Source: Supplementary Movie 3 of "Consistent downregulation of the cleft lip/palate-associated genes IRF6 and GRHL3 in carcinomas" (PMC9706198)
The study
The authors compare IRF6 and GRHL3 expression in normal and cancer cells, then force their expression in cancer cell lines by lentiviral transduction and test proliferation, epithelial-mesenchymal transition markers, migration and differentiation.

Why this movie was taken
It is one of three scratch-assay movies of the human oral squamous carcinoma line SCC-68 (control, IRF6, GRHL3). This one shows SCC-68 cells overexpressing GRHL3. A confluent monolayer in a 96-well plate was scratched with a 20 µl pipette tip, washed and given fresh medium. Single panel, greyscale IncuCyte S3 live imaging without a fluorescent marker shown; the cell-free gap runs horizontally. Six frames, at 0, 2, 4, 6, 8 and 10 h (clock at lower right). Scale bar 600 µm; printed field 1.46 x 1.97 mm.

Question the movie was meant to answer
How do the cells at the two edges behave after scratching, and does the width of the cell-free gap change over 10 h?

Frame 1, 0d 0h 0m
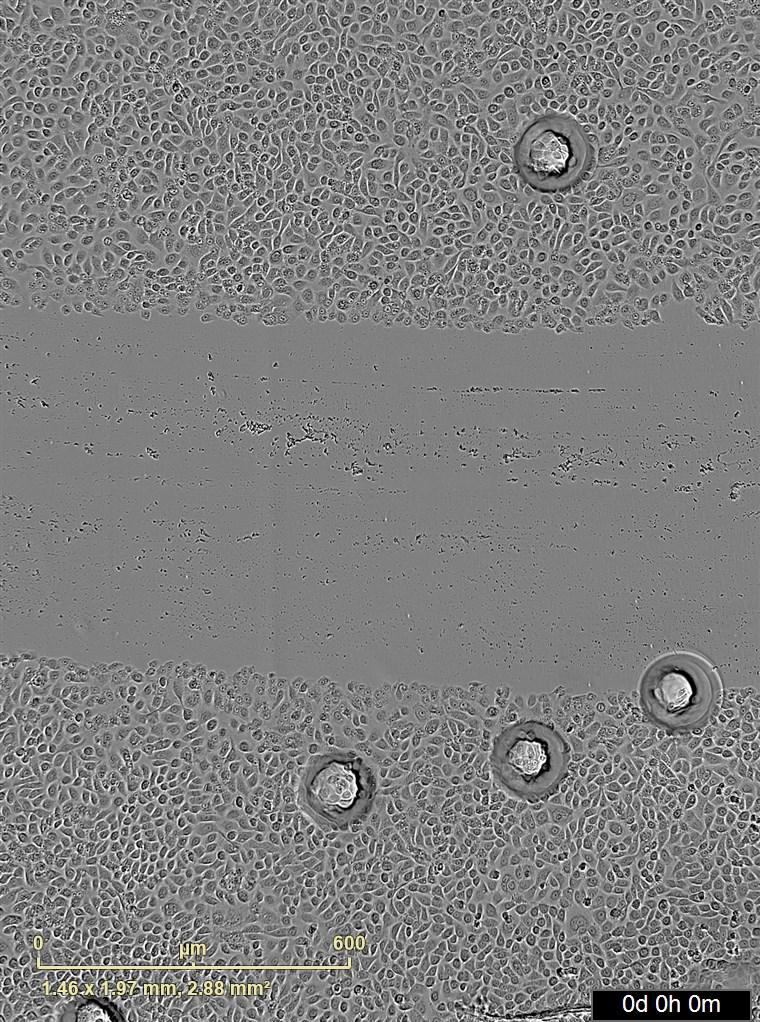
The SCC-68 cells form an oral carcinoma epithelium, a sheet in which each cell grips the substrate through integrin-based adhesions and its neighbours through junctions. Scratching removes a strip of that sheet. In other epithelia, cells at the new edge lose contact on one side, activate Rac, extend actin-driven lamellipodia and pull followers along through cadherin junctions; proliferation usually adds little over 10 h. GRHL3 is a transcription factor that promotes keratinocyte differentiation. In normal keratinocytes it also supports wound closure, by lowering E-cadherin and loosening contacts at the front [PMC8492311], whereas forcing it into bladder carcinoma cells slowed scratch closure [PMC8000182]. Either outcome is therefore plausible here, and judging it needs the control line.

The sheet is freshly wounded and has not yet responded. Both sides are densely packed with polygonal to slightly elongated cells, and the margins are nearly straight apart from one small bite in the upper one, facing each other across roughly 680 µm. Edge cells look compact, small and granular, without broad lamellipodia or leader-cell fingers, as expected of cells just sheared and partly retracted. The bare substrate holds only specks, some in rows along the scratch, probably remnants of torn cells or matrix. The large refractile bodies over the monolayer are probably gas bubbles left by the wash rather than cells: their outlines are perfectly circular.

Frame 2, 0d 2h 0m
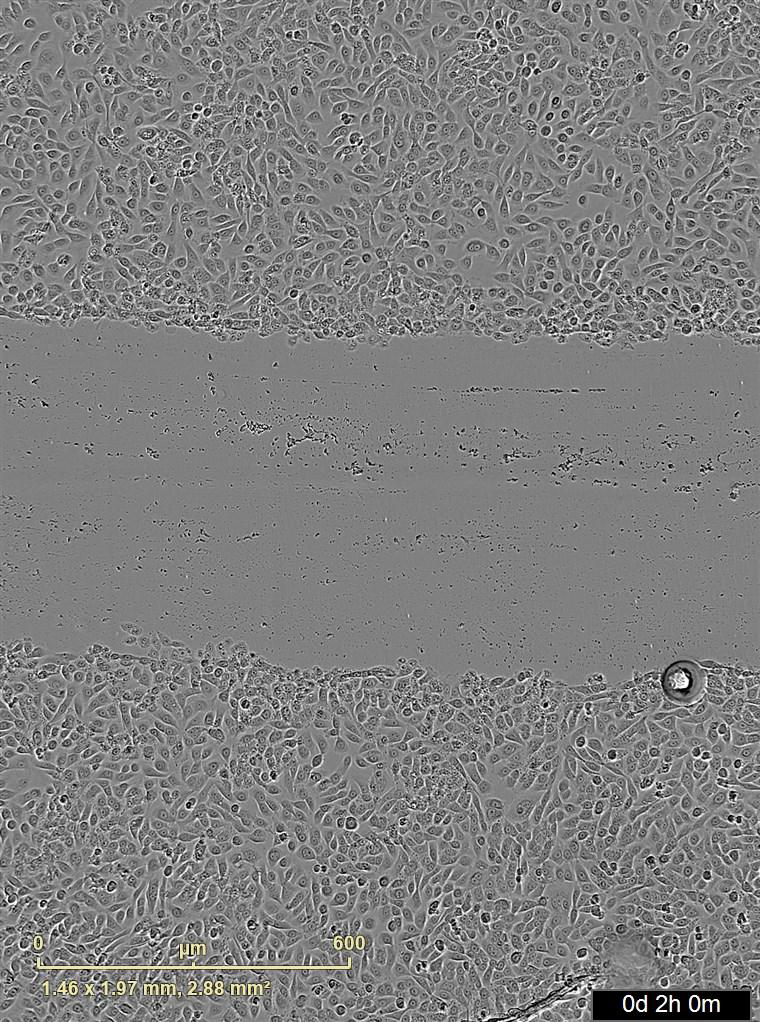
Both edges have already begun to move into the wound. Against the specks on the substrate, each margin has advanced about 30 µm on average (mostly 15–45 µm), and the gap is now mostly 610–635 µm, a loss of about 55 µm. Part of this may be edge cells re-spreading after the scratch rather than sustained crawling. The small bite in the upper margin has filled. The front is still compact and granular, with small clusters protruding at the lower margin and no broad lamellipodia resolved. In places, flattened cells lie along the margin, perhaps under tension from a contractile actin cable or a slightly curled edge; neither can be confirmed without a marker.

The sheet behind is also changing: cells have become larger, more elongated or spindle-shaped, and small openings separate them, while granular cells gather in clumps. Cells are probably respreading and loosening or rearranging contacts after scratching and washing, though a focus shift may sharpen the granularity. Control SCC-68 cells open similar spaces over the same two hours and lose a similar 65–70 µm of gap, so this early response need not depend on GRHL3.

Most of the bubbles have gone and one has shrunk in place; intact cells lie where they had been.

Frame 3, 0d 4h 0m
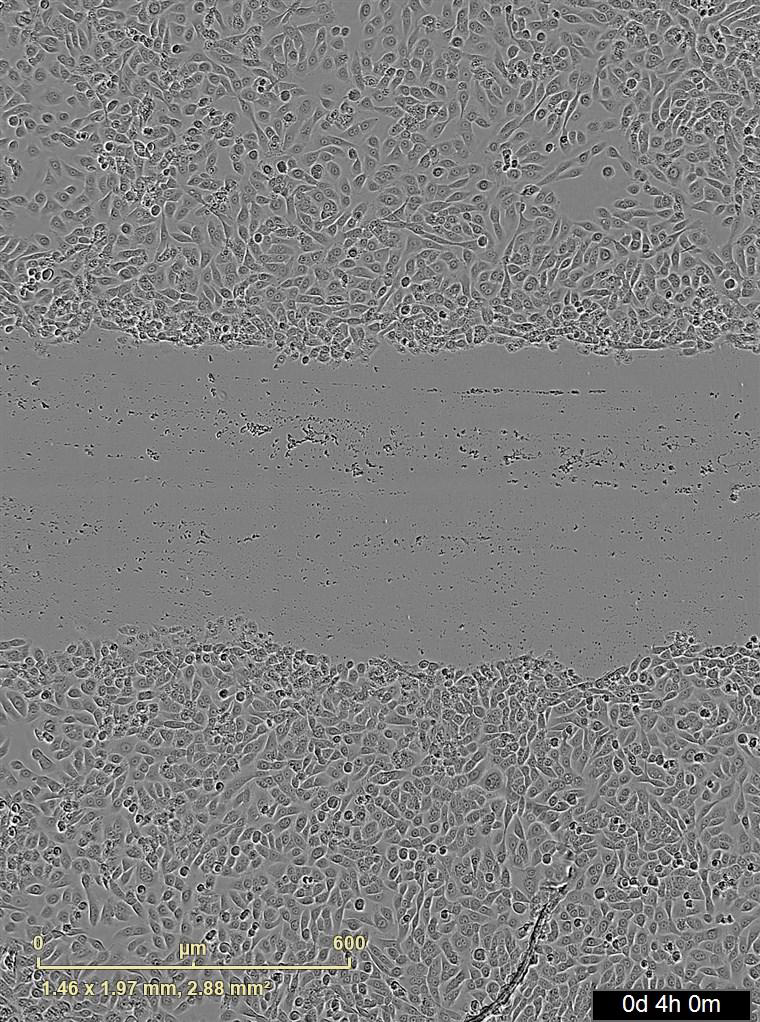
Both SCC-68 edges are now migrating as cohesive sheets, at about the same pace as in the first two hours rather than faster: the gap has lost another 50 µm or so. Over the same interval the control gap loses about 95 µm. Measured against the specks, the upper margin has advanced about 10–40 µm, on average nearly 25 µm. The lower margin is uneven: one stretch has moved about 50 µm, while a neighbouring notch has moved only 10–20 µm. The gap is now mostly 550–595 µm, and about 640 µm at the deepest part of the notch.

Elongated cells lie end to end along the notch, which suggests local tension, perhaps from a shared actin cable, holding that part back while its flanks crawl forward. The front remains compact and granular, with no scattering single cells, so cell-cell adhesion probably still couples it.

Behind the upper edge, openings between spindle-shaped cells persist and some have widened, consistent with cells spreading and shifting toward the wound rather than proliferation filling it. The last bubble has gone and the margin beneath it is intact.

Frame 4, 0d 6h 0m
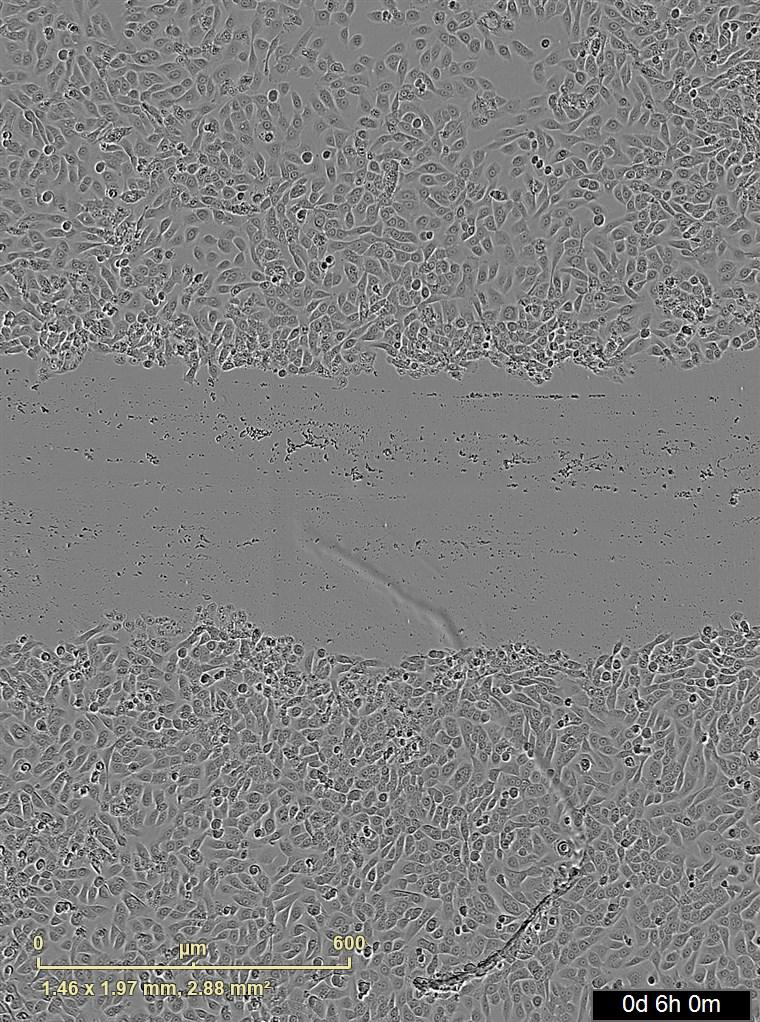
Both edges keep migrating collectively into the wound at about the pace of the previous interval. Relative to the specks, the upper margin has advanced roughly 15–55 µm, forming blunt lobes, and most of the lower margin about 20–60 µm. The gap is now mostly 480–550 µm, with a minimum near 450 µm.

The lower-edge notch has caught up, with elongated cells now behind a granular front. This weakens my earlier suggestion that tension holds it back: a contractile cable along a concave edge could instead pull it forward, alongside crawling cells. A neighbouring stretch has barely moved, leaving a gap of about 570 µm, so leading and lagging segments change over time.

The large opening behind the upper edge has largely filled while another lies farther back, suggesting that cells continue to rearrange as the front moves. No cells have clearly detached into the wound, consistent with retained adhesion. The blurred strand crossing the lower edge is probably an out-of-focus fibre, not a protrusion.

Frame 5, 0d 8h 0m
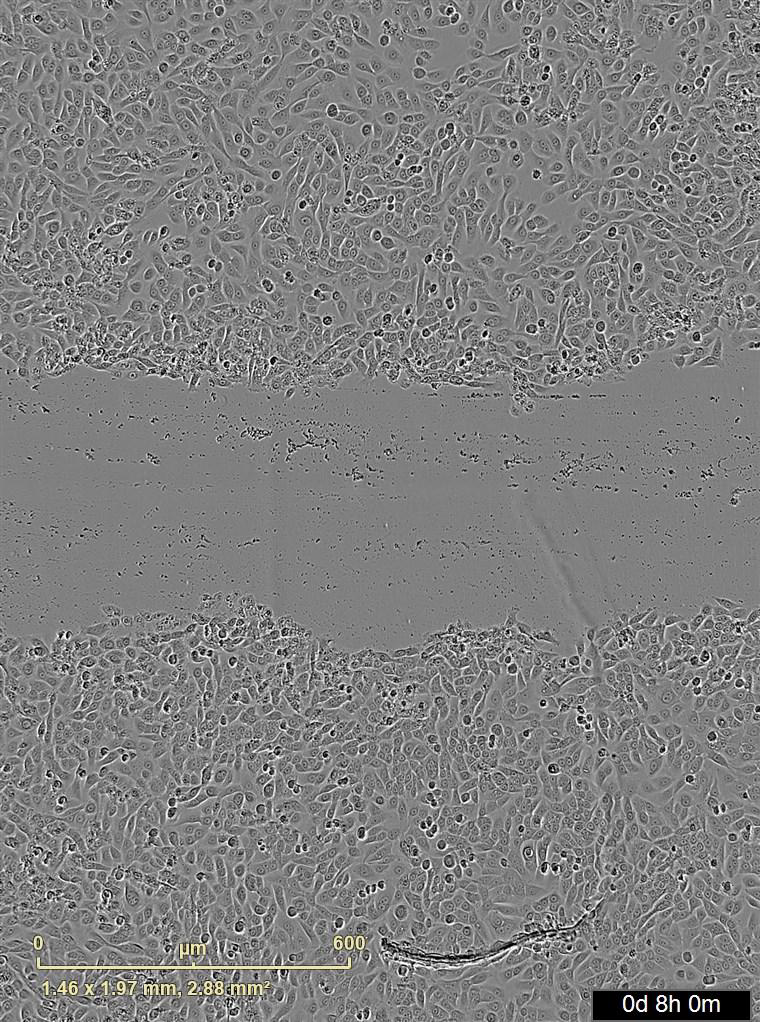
Both SCC-68 fronts continue to migrate collectively, at a similar but patchy pace: the gap has lost about 50 µm, whereas the control gap loses about 150 µm in the same two hours. Against the fixed specks, most of the upper margin has advanced about 20–35 µm, but the last 300 µm or so toward one end has hardly moved. The lower margin has gained mostly 10–50 µm, more along one half than the other. The gap is now mostly 400–515 µm.

The front is becoming rougher. A small granular cluster projects from the upper edge past a row of specks, and opposite it elongated cells form a pointed projection. These may be the first leader-like groups, but both remain attached to the sheet, so cells still seem mechanically coupled. The stretch that lagged at 6 h has advanced about 30 µm.

Behind the central lower edge, more cells are rounded, some in pairs or a short row, although their number over the whole lower sheet has changed little. Some are probably dividing, but dying or loosely attached cells would look similar, so division's contribution is unknown. The strand has shifted independently of the cells, supporting a loose fibre.

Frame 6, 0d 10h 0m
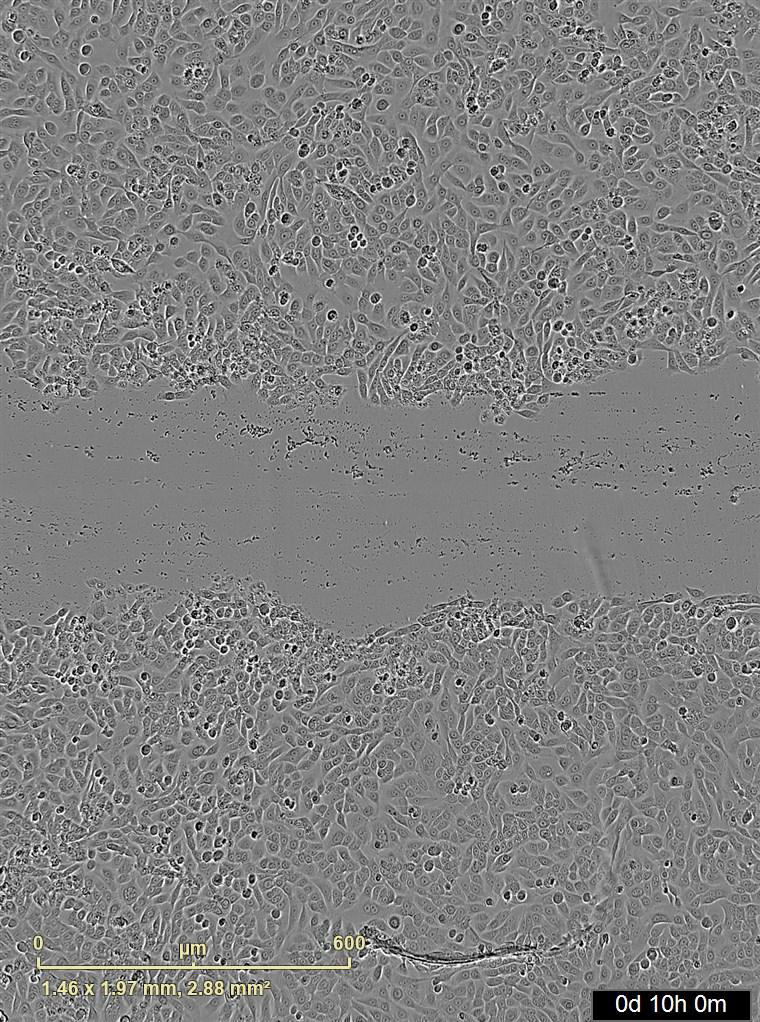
Both SCC-68 edges keep migrating as cohesive sheets, and the wound is still open at 10 h. Against the fixed specks, the middle of the upper margin has advanced about 35–70 µm, while the stretches on either side gain mostly 0–20 µm and one end barely moves. Most of the lower margin has gained 25–50 µm. The gap is now mostly 370–450 µm, about 335 µm at its narrowest, so on average it has closed by about 40% since scratching. The control wound has closed by about 84% at the same time, down to roughly 110 µm, so the GRHL3 cells lag well behind it in this pair of wells.

The pointed lower projection has been absorbed as the recess beside it advanced 70–100 µm, so it was probably not a stable leader group. The upper cluster has broadened into a lobe. Elsewhere, a notch lags, with elongated cells aligned along its flank, while spindle cells in the upper front point into the wound, probably crawling.

Fewer cells are rounded behind the lower edge on the side beyond the notch, and the short row is gone. Completed division or detachment could explain this; two-hour sampling cannot distinguish them. Slower migration is the likely reason for the lag, since the front stays intact, but the movie does not show how GRHL3 causes it.

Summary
SCC-68 cells overexpressing GRHL3 form an epithelial sheet whose newly exposed edges respond to scratching by collective migration. Work in other epithelia suggests that edge cells crawl by actin-driven protrusion while junctions transmit force to followers; neither mechanism is labelled here. At 0 h the compact margins faced each other across about 680 µm. By 2 h they had each advanced about 30 µm, while cells behind them spread, elongated and opened spaces, probably as the sheet recovered from the scratch and wash; control cells do the same. Through to 10 h both fronts advanced at a nearly constant mean pace but unevenly along their length, becoming lobed, and cells clearly separated from the sheet were not evident in the wound. This suggests adhesion was retained. A pointed lower projection at 8 h was absorbed by 10 h, so it was not a lasting leader group. The wound remained open, mostly 370–450 µm wide. Spreading and migration probably account for most of the closure; any contribution from division is unresolved.

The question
Both edges move inward as cohesive, granular fronts, and the gap narrows over 10 h. Its mean width is about 680, 625, 570, 515, 465 and 410 µm at 0, 2, 4, 6, 8 and 10 h, about 335 at its narrowest. That is roughly 40% closure, averaging 12 µm/h for the upper edge and 15 µm/h for the lower, with no slow start and no later acceleration. Distances are taken against the fixed specks, which removes a field shift of up to about 11 µm. The movie answers the question clearly. In the companion movies, measured the same way, the control gap falls from about 700 to 115 µm (84%) and the IRF6 gap from about 735 to 335 µm (54%), so GRHL3 cells close most slowly. The authors' captions also state a significant delay for both. One movie per line cannot by itself exclude well-to-well variation.

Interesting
1. GRHL3 cells start about as fast as controls but do not speed up. Both lose 55–70 µm of gap in the first 2 h; afterwards controls lose 95, then about 120–160 µm per 2 h, while GRHL3 cells stay near 50–60. I am confident of the difference between these wells, not its cause. Failure to polarise a front, stronger junctions or weaker traction could explain it. In normal keratinocytes GRHL3 instead loosens adhesion and aids closure [PMC8492311], while in bladder carcinoma cells forced GRHL3 slows scratch closure [PMC8000182]. Replicate wells, inducible GRHL3, E-cadherin and phospho-myosin staining and traction microscopy would separate these.

2. One central lower-edge stretch trails at 6, 8 and 10 h, with elongated cells along its flank; it advanced little more than half as far as its neighbours overall. Local tension, damaged matrix or weaker cells could explain this. The lag is clear, its cause unknown. Laser cuts along the edge and matrix recoating would test it.

3. Granular clumps gather from 2 h and stay prominent near both fronts, and rounded cells, some paired, become more common as the experiment proceeds. Both also appear in control cells, so neither is a specific sign of GRHL3-driven differentiation. Crowding, stress, division or death are possible, so I am unsure. Imaging every 5–10 minutes with a histone reporter and caspase dye, with involucrin staining in both lines, would distinguish them.

